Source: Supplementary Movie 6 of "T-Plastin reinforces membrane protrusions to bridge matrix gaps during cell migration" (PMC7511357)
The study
The authors print ladder-like patterns of adhesive fibronectin stripes separated by non-adhesive gaps, add human umbilical vein endothelial cells (HUVEC, hTERT-immortalised) in suspension, and film them. They test what the actin-bundling protein T-Plastin does in cells on these patterns.

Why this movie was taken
It shows T-Plastin knockout HUVEC (CRISPR/Cas9; the clone is not stated in the caption) on a pattern with 4 µm gaps, for comparison with a movie of wild-type cells on the same spacing. Yellow is F-tractin-mCitrine, a reporter of F-actin, expressed in the cells. Magenta is fluorescently labelled fibronectin; each stripe is designed as 2 µm by 20 µm. The dark spaces between stripes are coated with PLL-PEG, to which cells cannot adhere. Single panel, one frame every 30 s, with a printed clock (min:s) from 00:00 to 124:30. Scale bar 10 µm.

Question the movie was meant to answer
How do the shape, edge and covered area of a cell without T-Plastin change over time on stripes separated by 4 µm gaps?

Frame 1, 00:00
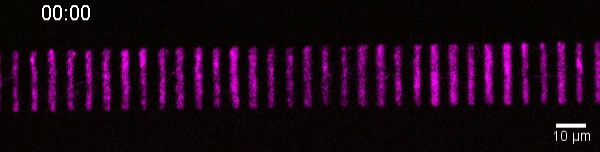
Endothelial cells spread by coupling two machines: integrins grip fibronectin and build adhesions, while Arp2/3-branched actin polymerises against the membrane and pushes a lamellipodium outward until new adhesions anchor it. Here the ladder separates the two, since integrins can engage only the 2 µm fibronectin stripes. Over the 4 µm of PLL-PEG between them, the edge must extend without underlying adhesions, pushing against membrane tension and actomyosin pull, until it touches the next stripe. T-Plastin crosslinks actin filaments into tighter networks and bundles, so it could plausibly stiffen an unsupported protrusion. These HUVEC lack it, and the movie asks whether their edge still crosses gaps, holds what it gains and enlarges the cell's area, or stalls and falls back; the wild-type comparison is in another movie.

At this moment no cell has engaged the ladder: there is no F-tractin signal on or between the stripes, so any cell is still in suspension, outside the field or above the focal plane. The fibronectin stripes are intact and regularly spaced at about 6 µm, as designed, with dark gaps between them. Their label varies from stripe to stripe, so ligand density probably does too, which could locally affect adhesion. This is the bare-matrix baseline for the first landing.

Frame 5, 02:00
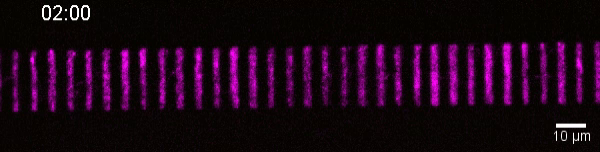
The knockout cells have still not reached the ladder: no F-tractin signal appears on any stripe or gap through 02:00, so adhesion and actin-driven spreading have not begun here. Suspended cells probably still have to settle onto the stripes, so this delay says nothing about the loss of T-Plastin.

The fibronectin itself stays put, each stripe keeping its outline and its relative label, which shows that the ligand is stably attached and that later remodelling or pulling by a cell could be told apart from this baseline. A few gaps carry very faint, unchanging wisps of fibronectin signal, some reaching toward a neighbouring stripe. If these are real stray ligand, the gaps are not perfectly bare there, and integrins might find a weak foothold, so a crossing at such a spot would be less clean evidence for unsupported protrusion.

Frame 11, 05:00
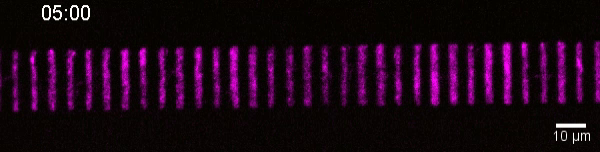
No knockout cell has landed yet: F-tractin signal is absent from every stripe and gap through 05:00, so integrin engagement and actin-driven spreading have still not begun in this field. The spreading clock for a cell here should therefore start at its first contact, not at 00:00, and the wait still tells us nothing about T-Plastin.

The fibronectin stripes keep their positions, lengths and relative label. Some look slightly thinner at 05:00, but this appears in a single step with no cell present, so it is more likely a focus or compression effect than ligand being lost or pulled. Shifts of this size should not later be read as a cell remodelling its matrix.

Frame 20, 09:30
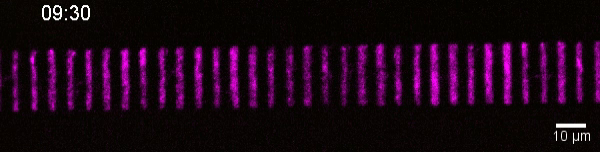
The knockout cells have still not engaged the ladder: no F-tractin-labelled cell body, edge or adhesion-linked actin appears on any stripe or gap through 09:30. Integrin-based attachment and lamellipodial spreading therefore remain unobserved here, and the area covered by cells is still zero. The likely limit is delivery, with suspended cells yet to settle on this short stretch of ligand or drift into it. A failure to adhere or protrude would first require a cell to arrive, so this wait gives no evidence about T-Plastin.

The fibronectin stripes keep their positions, ends and uneven label, and the faint wisps in the gaps persist. The slight thinning noted at 05:00 has not progressed, which supports reading it as an imaging effect rather than ligand loss. The matrix is thus a stable reference for the first landing.

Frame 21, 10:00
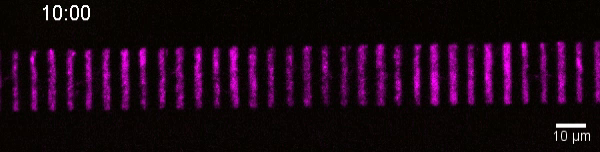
The system did not visibly change between 09:30 and 10:00: no knockout cell has reached the ladder, and F-tractin signal is still missing from every stripe and gap. No integrin adhesion or actin-driven edge has therefore formed in this field, the covered area stays at zero, and the behaviour of cells without T-Plastin on 4 µm gaps remains untested.

The fibronectin keeps even its small irregularities, such as a dense spot at the end of one stripe that bulges slightly into the gap and the faint wisps between stripes. Only grain-level flicker separates the two frames, so the ligand is neither detaching nor being rearranged over this interval. Such features probably date from printing, and if a cell later lands there they should not be mistaken for fibronectin it has pulled into a gap.

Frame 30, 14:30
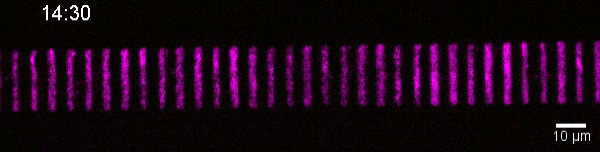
The system did not visibly change between 10:00 and 14:30: no knockout cell has touched the ladder, and no F-tractin signal appears on any stripe or gap, even briefly. Not even a transient contact, such as a cell probing the fibronectin and letting go, was caught at the 30 s sampling. Integrin adhesion and actin-driven spreading have therefore still not begun here, covered area remains zero, and the role of T-Plastin in crossing 4 µm gaps is untested.

The fibronectin stripes keep their outlines, uneven label and the faint wisps between them, with only grain-level flicker. Their label also shows no progressive dimming over these minutes, so bleaching is probably slight, and a later local loss or displacement of fibronectin beneath a cell could reasonably be attributed to that cell.

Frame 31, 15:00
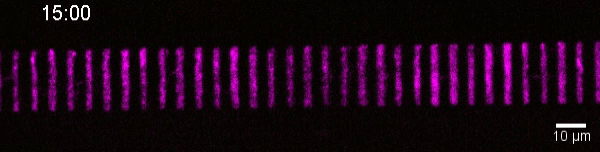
The system did not visibly change between 14:30 and 15:00. No knockout cell has reached the ladder, and no F-tractin signal marks a cell body, lamellipodium or fine protrusion on any stripe or gap. Without contact, integrins have no fibronectin to bind and there is no edge to push across the 4 µm spaces, so covered area stays at zero and the need for T-Plastin remains untested.

The fibronectin stripes keep their positions, ends and internal pattern of denser and sparser ligand. A few look slightly thinner or grainier along their length, but this arises in one 30 s step across cell-free matrix, as at 05:00, so it is more likely an imaging or compression effect than ligand loss. Its recurrence without a cell supports the earlier caution: only a lasting displacement or loss of fibronectin, confined to where a cell sits, should count as remodelling.

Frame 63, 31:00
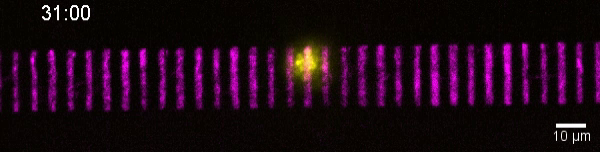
A T-Plastin knockout cell has now reached the ladder, and its slowing suggests that fibronectin has begun to capture it. The cell comes in over non-adhesive PLL-PEG around 25:30 and lies over the stripe ends by 28:30. It covers roughly 18 µm in 3 min with no leading edge, so it probably drifts or rolls rather than crawls. By 31:00 it has shifted only about 4 µm further, centring on one stripe. Early integrin binding would explain this, although settling alone could contribute.

The cell still looks rounded. F-tractin forms a compact cluster of bright patches within a haze, as expected from cortical actin in a body rising above the focal plane. The patches flanking the stripe may be blebs or small ruffles, but no flat lamellipodium is visible. Overlap with neighbouring stripes is therefore probably the cell's overhang, not a crossed gap. The fibronectin beneath is undisturbed, and the spreading clock starts at about 25:30–28:30.

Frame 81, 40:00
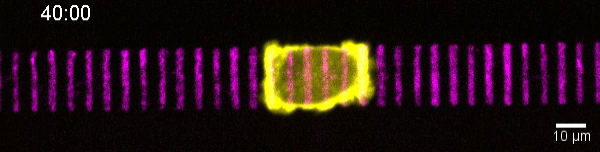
The knockout cell has switched from capture to fast, actin-driven spreading, and it crosses 4 µm gaps without T-Plastin. By 32:30 F-tractin extends mainly along the first stripe, where integrins have continuous ligand. Lobes then touch both neighbouring stripes around 34:00, and by 40:00 the cell spans six stripes. Its length along the ladder grows from about 10 to 39 µm, so active spreading starts near 31:00–32:30, a few minutes after first contact.

The dense F-tractin rim fits branched actin pushing the membrane outward, with each new stripe probably supplying adhesions that anchor the next advance. Parts of the edge cross first and the rest fills in later: at 37:00 a thin, filopodium-like projection and a broader lobe reach the same stripe separately, and the notch between such footholds has closed by 39:00. Past the stripe ends, with no fibronectin to catch it, the cell overhangs only slightly, giving a nearly rectangular shape. Extension slows after 38:30, with one end nearly stationary. T-Plastin is therefore not essential for initial crossing; whether this cell holds its gains remains open.

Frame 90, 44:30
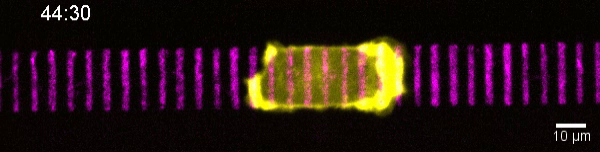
The knockout cell resumes spreading in steps, crossing two further gaps fully or nearly so at one end and starting a third at the other, again without T-Plastin. At 41:00 the leading F-actin rim lies straight along its stripe, as if paused. By 41:30 a weakly labelled lobe, probably a thin lamellipodium, touches the next stripe near one end, and a corner fills in by 42:00. The edge covers that stripe by 43:00, as a faint veil reaches the following one, which is mostly covered by 44:30. The opposite end crosses only near one corner, starting as a pointed projection at 43:30. Cell length grows from about 38 to 55 µm, touching nine stripes.

This sequence supports local crossing followed by sideways filling, probably as new adhesions anchor the edge. Lobes beyond the stripe ends come and go, consistent with fibronectin stabilising protrusions. The dense F-tractin band moves with the front and thins behind it, suggesting actin turnover there. No gained stripe has been lost, but durability remains untested.

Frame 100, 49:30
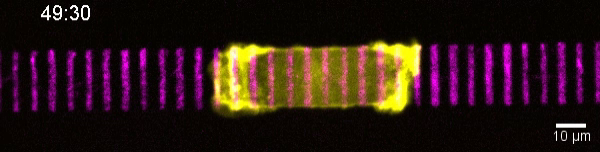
The knockout cell keeps enlarging, adding two full gap crossings at one end and starting a third at the other, with no lasting loss of a gained stripe. F-actin first completes a half-crossed stripe: a slanted dense rim bridges from the anchored corner to the stripe behind at 45:30–46:00, and the notch fills by 47:00. Weakly labelled projections with denser margins then bridge from mid-edge, touching the next stripe at 47:00 and another by 48:00, before the edge broadens across each. Crossing therefore need not begin at a corner.

The opposite front completes its stripe by 45:30, then waits about 3 min until one corner reaches across at 48:30; by 49:30 it holds only part of that stripe. The ends thus advance unevenly, probably limited by when a local protrusion finds fibronectin and anchors. Cell length rises from about 55 to 71 µm, touching twelve stripes. Dense F-actin again thins behind the faster front, supporting actin turnover there.

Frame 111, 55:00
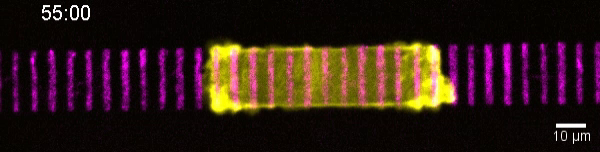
The knockout cell keeps widening without T-Plastin, but protrusion has switched ends: the formerly slower front now advances, while the other stays on its last stripe, with only small lobes probing the gap. Shared actin or membrane tension could link the two, though local chance in finding fibronectin would also suffice.

At the active end, dense F-actin spreads sideways along the half-held stripe from 50:30 to 52:00, probably zipping along new adhesions. A faint veil, likely a thin lamellipodium, then leads into the next gap. Its middle and trailing half hold the next stripe by 53:00, with most of the stripe covered by 54:00. By then another faint lobe reaches out from the corner that had lagged, and by 55:00 it has become a dense F-actin foothold. Initiation sites thus shift along the edge.

Cell length grows from about 70 to 83 µm, touching fourteen stripes, and no gained stripe is lost. F-tractin thins behind the advance but persists along the free sides, perhaps as tension-bearing actin bundles.

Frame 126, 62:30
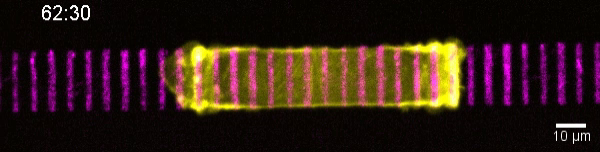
The knockout cell now extends at both ends, gaining two stripes at the end that had been waiting and completing its half-held stripe at the other by 57:30. Simultaneous advance until then argues against the strict end-to-end competition I suggested earlier.

The reactivated end first crosses at mid-edge: by 56:00 an F-actin-rich tongue holds the middle of the next stripe while both corners lag, then it broadens to span the whole stripe by 59:00, probably as new adhesions form along it. A dense F-actin band then sits on that stripe, with little advance until a faint veil enters the gap at 61:00. By 62:30 this veil, probably a thin lamellipodium, has covered most of the next stripe, where F-tractin patches may mark new adhesions, and bulges to the one beyond. The band behind breaks up centrally, suggesting actin disassembly or redistribution forward.

The opposite end's veil at 61:00 gains no stripe. Cell length rises from about 83 to 101 µm, with no stripe lost.

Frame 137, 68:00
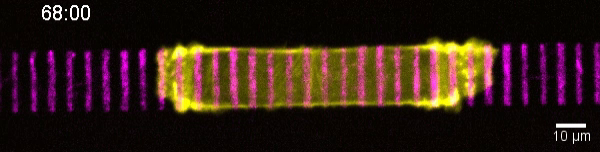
The knockout cell keeps gaining ground at both ends, and the end that had gained no stripe at 61:00 now crosses two gaps in quick succession from one corner. That corner touches the next stripe by 63:30, then its foothold lengthens along the fibronectin. By 66:00, with this stripe only about two-thirds held, the same corner reaches the following one. A staircase-like front results by 67:00, so a foothold can support another crossing before its own stripe is filled.

The dense F-actin band behind this front clears progressively from the advancing corner, persisting at 68:00 only where the opposite corner lags. This suggests local actin disassembly or redistribution. Bright F-tractin patches also remain over a gap, probably ruffles or margin remnants, which weakens my reading of similar patches as adhesions.

At the other end, the bulge holds a narrow mid-stripe foothold through 65:00, then widens along most of the stripe. Cell length grows from about 101 to 115 µm, touching nineteen stripes, with none lost.

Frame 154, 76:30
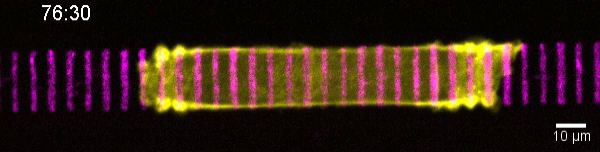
The knockout cell still gains stripes at both ends but more slowly: length rises from about 115 to 129 µm, roughly 1.6 µm/min against nearer 2.5 before. Growing tension or limited membrane or actin could contribute, though slow local capture would suffice.

At the staircase end, a faint veil from the advanced corner reaches the next stripe by 69:30, but the foothold stays short while the lagging corner catches up. By 75:00 it lengthens to about half the stripe, with dense F-actin at its inner edge, and the corner is already probing toward another stripe. The opposite end sends a narrow mid-edge projection across by 71:00, which widens along most of its stripe by 76:30.

Veils elsewhere over the gap advance and withdraw around 71:00 and 73:30, whereas footholds persist, suggesting that fibronectin anchorage decides which protrusions survive. Near both ends, F-actin bulges at stripe ends and dips between them, consistent with tension between adhesions. Only the wild-type comparison can link this instability to T-Plastin.

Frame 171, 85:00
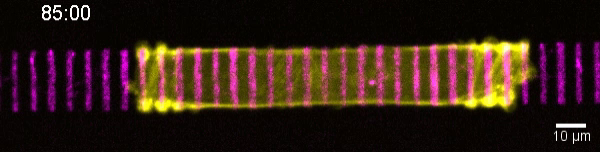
The knockout cell keeps elongating but at its slowest pace so far, partly because it is consolidating stripes it has already reached. Length rises from about 129 to 137 µm over twenty-two stripes, with none lost, and area grows by about 20 µm² per min against nearly 30 in the previous interval.

At the staircase end, the advanced corner touches the outermost stripe around 76:30–78:00, and its foothold lengthens to more than half the stripe by 85:00. The stripe behind fills to its far end by about 82:00. The edge between footholds is often concave, fitting tension between adhesions. A rounded lobe beyond the stripe ends at 82:00 shrinks again, probably an unanchored bleb or ruffle.

Oblique F-actin bands appear behind this front, tilted like the earlier slanted edge, so they may be former margins left behind as contractile arcs. The other end holds the full length of its outermost stripe by 80:00 and builds dense F-actin at both corners; by 85:00 a small lobe from it has nearly crossed the next gap.

A fibronectin-labelled spot emerges beside a mid-cell stripe and lies over the gap from about 81:00. It could be internalised ligand or a drifting particle, since the stripes look intact.

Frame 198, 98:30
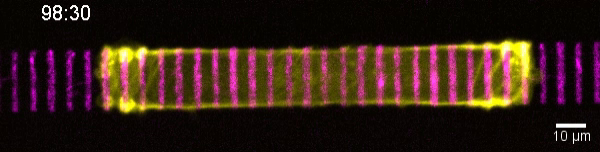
The knockout cell adds two whole stripes at the end that was only probing at 85:00, holding twenty-four by 98:30. Length rises from about 137 to 151 µm, but area still grows by slightly under 20 µm² per min, so the slow pace of the previous interval continues without becoming an arrest.

The small lobe gains a foothold near mid-stripe by 87:00, which lengthens over most of the stripe by 89:30. The edge then pauses, building a dense F-actin rim at 92:00–94:00 with a row of puncta just behind, perhaps adhesion-linked actin or small ruffles. By 96:00 the next stripe is touched along much of its length, and by 98:30 it is fully held while the rim thins.

The staircase end fills its outermost stripe but then fails a crossing. A narrow mid-edge lobe touches the next stripe at 89:30, stays for about 3 min and has withdrawn by 93:00; a new veil reaches the same place only at 98:30. Touching fibronectin is thus not enough, probably because the contact anchored too weakly against tension. The lobe follows one of the stray fibronectin wisps, so even this bridge may not have been wholly unsupported.

The fibronectin-labelled spot moves about 3 µm onto a neighbouring stripe by 93:00, so it is mobile, possibly internalised or surface-carried.

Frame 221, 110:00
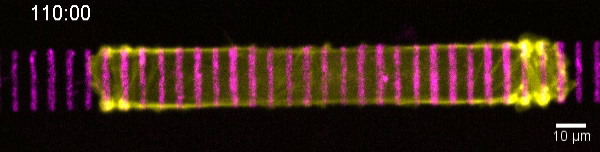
The knockout cell adds two more stripes at one end, each through a narrow mid-edge bridge that then widens. Its length rises from about 151 to 164 µm, and it loses no stripe. The first bridge is a successful second attempt: the lobe holds a point on the stripe by 99:00, where the earlier contact failed, and fills most of that stripe by 104:00, with dense F-actin in the bridge. A thin lobe reaches the following stripe by about 105:00 and has spread along all but one end of it by 110:00. Each sequence takes only about 5 min, so even this elongated cell still crosses readily.

Both bridges cross where faint fibronectin wisps span the gaps, so stray ligand may have guided them. These wisps fade once covered, perhaps gathered or taken up; other cells also rearrange adsorbed matrix proteins (PMC3090403).

Both corners lag each time. Dense F-actin clears from the middle of the former front but stays at the stripe ends, where tension along the free sides probably anchors and may restrain the edge.

The opposite end puts a weakly labelled lobe against its next stripe around 100:00–103:00 but barely broadens it by 110:00, perhaps because adhesion there is poor. The fibronectin-labelled spot moves off the far side of its stripe, still travelling in the same direction.

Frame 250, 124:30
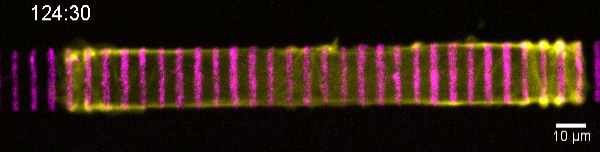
The knockout cell is still spreading at both ends when the movie finishes. It grows from about 164 to 175 µm over twenty-nine stripes by 122:00, with none lost, and a faint veil reaches a thirtieth at the very end. The previously slow end broadens along its stripe by 112:30, so poor adhesion there, as I suggested, was at most a temporary limit. A veil touches the next stripe by 116:30, before the lagging corner behind is fully filled, and holds its full length by about 120:00. The opposite end crosses through two narrow spikes, touching the next stripe at about 112:00 and 114:00; the edge between them fills by 115:00, and the whole stripe by the end.

Dense F-actin at the lagging corner thins as that corner advances, fitting disassembly or redistribution. The fibronectin bulge on the newly covered stripe shifts about 3 µm inward, into the gap beneath the cell, by 120:00 and stays there, while nearby wisps fade. Traction or uptake could explain both; endothelial cells elsewhere internalise fibronectin bound to α5β1 integrin (PMC5122980).

T-Plastin is thus dispensable for crossing and holding 4 µm gaps in this cell, through stepwise bridging and anchorage. Stray ligand may have helped at some gaps, but others with no visible wisp were crossed too. Whether T-Plastin makes crossing faster or more stable needs the wild-type comparison.

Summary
Endothelial cells spread by pushing actin-rich protrusions outward and anchoring them through integrins on fibronectin. Here almost all ligand is on the stripes, so each advance must bridge 4 µm of mostly unanchored membrane. The ladder stayed empty until a T-Plastin knockout cell arrived around 25:30–28:30, still rounded. Active spreading began near 31:00–32:30, and the cell spanned six stripes by 40:00. It then advanced stepwise in both directions: a faint veil, narrow lobe or spike touched the next stripe, the foothold usually widened along it, and dense F-actin behind the front often thinned, suggesting turnover. Length reached about 55 µm at 44:30, 129 µm at 76:30 and 175 µm over twenty-nine stripes at 122:00, with a veil reaching a thirtieth at the end. Growth slowed but never stopped. Several veils withdrew, and one contact with a new stripe was lost after about 3 min and later re-made, but no stripe held over its length was lost. The sides, with no ligand beyond the stripe ends, stayed almost straight and F-actin-rich, probably under tension.

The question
The knockout cell changed from rounded to a long, nearly rectangular band. Its width stayed near 20–21 µm, set by stripe length, so area grew mainly by elongation: roughly 1,150 µm² at 44:30, 2,650 at 76:30 and 3,700 at 124:30. Area gain fell from about 75 µm² per min at 40:00–49:30 to just under 20 at 76:30–98:30, then rose slightly. Its end edges were uneven, with lobes, staircases and concave stretches that filled in later; its sides stayed smooth apart from brief lobes. The movie answers the descriptive question clearly for one cell. It answers only partly what T-Plastin does: the protein is not essential for crossing here. One wild-type cell filmed on the same spacing spread similarly (about 2,150 µm² against 2,300 for the knockout, 30 min after each reached 400 µm²), so this pair shows no deficit; a modest effect would need many cells.

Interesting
1. The cell spread at both ends without forming a retracting rear, even at 175 µm. Symmetric ligand may keep it unpolarised. The behaviour is clear; its cause is a guess. Rac and RhoA activity sensors, or a ladder with graded fibronectin, could test this.

2. Narrow footholds usually preceded full stripe coverage, and unanchored veils withdrew, but one lobe touched the next stripe from 89:30 to 92:30 and still retracted. Adhesion strength, not touch alone, may decide which protrusions survive. The sequence is well supported, the mechanism moderately. Imaging paxillin with F-tractin, or blocking integrins after spreading begins, would show whether adhesions precede widening.

3. Stray fibronectin may have helped some crossings, and the cell appeared to clear it. Several narrow bridges, including those at 89:30, 99:00 and 116:30, lay on faint wisps present before the cell arrived, although many gaps without visible wisps were crossed too. Most wisps had faded beneath the cell by the end, while small fibronectin-labelled spots appeared over gaps; one travelled about 9 µm between 78:00 and 120:00, and a stripe-end bulge shifted inward by 120:00. Loss of wisps is moderately supported; guidance, traction and uptake are guesses. Patterns with cleaner gaps, surface quenching of the fibronectin label, endosome markers or myosin inhibition could separate these.

